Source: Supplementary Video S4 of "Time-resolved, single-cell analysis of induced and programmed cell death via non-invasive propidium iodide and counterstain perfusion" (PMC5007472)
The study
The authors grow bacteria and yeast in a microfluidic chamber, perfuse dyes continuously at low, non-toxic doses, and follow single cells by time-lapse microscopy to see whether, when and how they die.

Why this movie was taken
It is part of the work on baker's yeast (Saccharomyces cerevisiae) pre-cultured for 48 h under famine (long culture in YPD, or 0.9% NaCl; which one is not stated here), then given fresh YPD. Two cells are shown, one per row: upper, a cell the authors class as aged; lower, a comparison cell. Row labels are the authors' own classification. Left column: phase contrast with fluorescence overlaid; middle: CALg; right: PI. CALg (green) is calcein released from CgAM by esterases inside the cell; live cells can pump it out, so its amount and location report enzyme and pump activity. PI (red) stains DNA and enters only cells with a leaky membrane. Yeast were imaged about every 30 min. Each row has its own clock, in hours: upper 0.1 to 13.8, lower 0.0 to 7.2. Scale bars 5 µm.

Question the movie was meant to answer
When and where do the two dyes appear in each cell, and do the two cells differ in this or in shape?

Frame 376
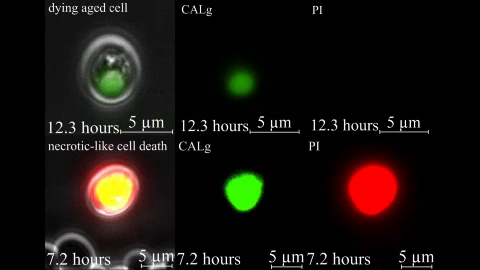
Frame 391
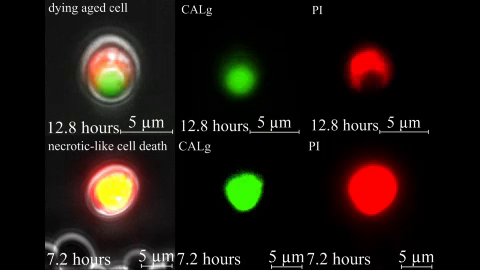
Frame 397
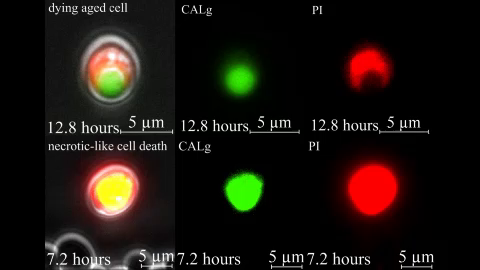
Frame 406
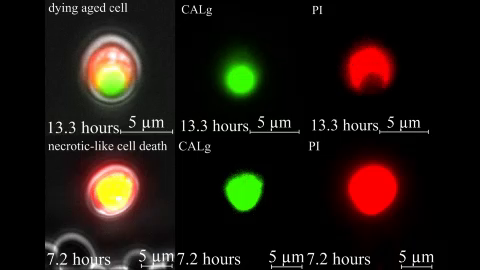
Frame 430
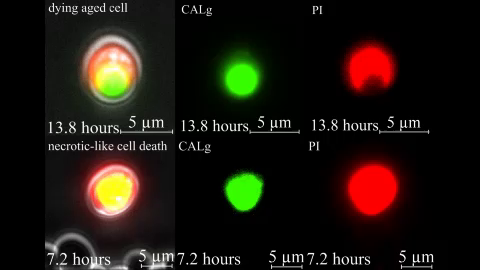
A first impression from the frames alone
An inner compartment holds its calcein for at least an hour inside a cell whose plasma membrane already leaks. Seen: between 12.3 and 12.8 hours PI goes from near zero to a strong crescent around the calcein disc. The disc stays round and confined through 13.3 and 13.8 hours, with only a weak CALg haze outside it. Known: calcein and PI are both small dyes of roughly 600-700 Da, so a breached boundary should lose or admit them well within half an hour. Inference: the probable vacuolar membrane survives plasma membrane failure, and also survives the sudden osmotic exposure when cytoplasmic solutes leak away. This makes death a staged loss of barriers. It also means calcein retention alone does not show that a cell is alive. Proteases held in an intact vacuole would not yet digest the dead cytoplasm. The background links the marker to enzymes and pumps but does not describe this outlasting.

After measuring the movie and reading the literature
Yeast vacuole stays distinct after the cell leaks
In one dying old yeast cell the green-stained inner ball, probably the vacuole, stays distinct for at least an hour after the outer membrane lets in a death dye; the paper already says these vacuoles stay intact, and whether the ball truly holds its dye was not tested.

Whether the compartment truly holds its dye cannot be tested here: calcein's precursor is supplied throughout, the membrane is not labelled, and there is one cell with three time points after death.

In that cell, a large round compartment, probably the vacuole, is filled with green calcein. Between 12.3 and 12.8 h the plasma membrane fails: PI jumps from near background to saturation. PI fills the cytoplasm and leaves a notch at the green disc. Disc, notch and a phase edge are present at all 3 later time points, through 13.8 h. So an inner compartment does stay distinct for at least one hour.

Several measurements go against simple holding. Total green doubles as PI enters and is about 3.7 times the earlier value an hour later, with the disc clipped from 13.3 h. Green in the cytoplasm climbs at a fixed spot from 1.4 to 29.9, 54.2 and 67.9; it is one-sided and not readily explained by PI bleed-through. A smaller haze had come and gone at 9.3 h, before PI entry, so haze is not specific to death. PI in the notch also rises. The lower cell in the same movie keeps saturating green for 1.5 h after PI entry, 99% of it inside the PI area and with no vacuolar disc. Bright calcein in a dead cell therefore does not require an intact vacuole. The paper's 14.3 h image shows a wide green halo, with different display.

Related support is thin. In Video S6 one cell keeps a PI-poor vacuole for about 6.5 h inside a PI-positive cell, but PI needs nucleic acid to shine, so darkness does not test the membrane. The vacuole then disappears, and my measurement cannot tell rupture from collapse. Video S5 shows calcein bodies fading inside one PI-positive zygote with its bud.

The best account is a vacuole still bounded by membrane, perhaps leaking, in this one cell (about 0.6). Dye bound to cell material, or a leaky compartment being resupplied, is not excluded. Osmotic survival and enclosed proteases are untested ideas.

The finding is in the source paper. Its supplement says of this movie that aged cells, later PI-positive, "accumulated CALg in their vacuoles, which remained intact"; Fig. S9b shows the cell. Fig. 6c shows another aged cell without calcein. Opening yeast plasma membranes while vacuoles keep their solutes is an established method. What I did not find described is the calcein rise outside the vacuole after PI entry, in one cell and with an ordinary explanation available. Interest is low.

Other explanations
1) Calcein bound to a gel, precipitate or dead cell material without a working membrane: about 0.2. For: disc does not empty; the lower cell keeps CALg after PI entry without a disc. Against: a sharp vacuole-like disc already present for hours before death.
2) Leaky vacuole resupplied by continuing CgAM hydrolysis: about 0.15 as main cause; partial leak may coexist with the best explanation. For: CgAM always present, green sum up about 3.7-fold, cytoplasmic haze. Against: the disc edge stays steep.
3) Brightening by pH rise or loss of quenching: explains the jump in green at PI entry, not confinement; cannot be separated here, and compatible with 1, 2 or the best explanation.
4) Display or focus artefact: under 0.05 for the disc and notch together. Clipping does explain the apparent disc growth after 13.3 h; focus may explain the 9.3 h haze.
5) Repeated phase images after death: phase correlation 0.95-1.00 between 12.8 and 13.8 h against 0.77 across PI entry; the noise test failed its positive control (held frames correlated only 0.11), so it decides nothing. Fluorescence differs between steps.

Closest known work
PMC5007472 (source, opened): nearest; it states that these calcein-filled vacuoles remained intact, for this movie. What is left is only the measured rise of calcein in and outside the disc after PI entry, in 1 cell.
PMC13160679 (opened at passages): established copper or cytochrome c method that opens the yeast plasma membrane and leaves vacuolar amino acids in place, citing work from 1973-1988. Same principle; induced, not aged-cell death.
PMC8623074 (opened at passages): opposite order, BaP1 permeabilises the vacuole (CMAC, Pep4) without loss of plasma membrane integrity.
PMC7615778 (opened at passages): Arabidopsis root cap, vacuolar collapse late and variable relative to PI entry.
PMC4802709 (opened at passages): rice cells positive for both fluorescein and nuclear PI; dye in cytoplasm, excluded from the vacuole. So esterase dye with PI entry is known.
PMC12074022 (search abstract only, not opened): V-ATPase disassembly and vacuole alkalinisation in ageing yeast.

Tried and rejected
PI bleed-through as cause of the haze: unlikely, though exposures could differ. Blur alone: rejected, the haze is one-sided. Noise test for repeated frames: failed its positive control. S6 automatic hole-filling found nothing because the notch is not closed. S6 row profiles changed row after 7.8 h, so I repeated them at a fixed box: PI there is 20 at 7.8 h, 38-40 at 8.3 h and 8 later, while the right rim falls from 93 to 40 to 7. The vacuole is gone in the frames, but the measurement does not separate rupture from collapse or movement of the cell; my earlier statement of a clean second rupture is withdrawn, and bursting rests on the authors' text. Searches returned no closer paper than the source; a 2012 report on vacuolar permeabilisation in stressed yeast, cited in PMC8623074, was not found and not read.

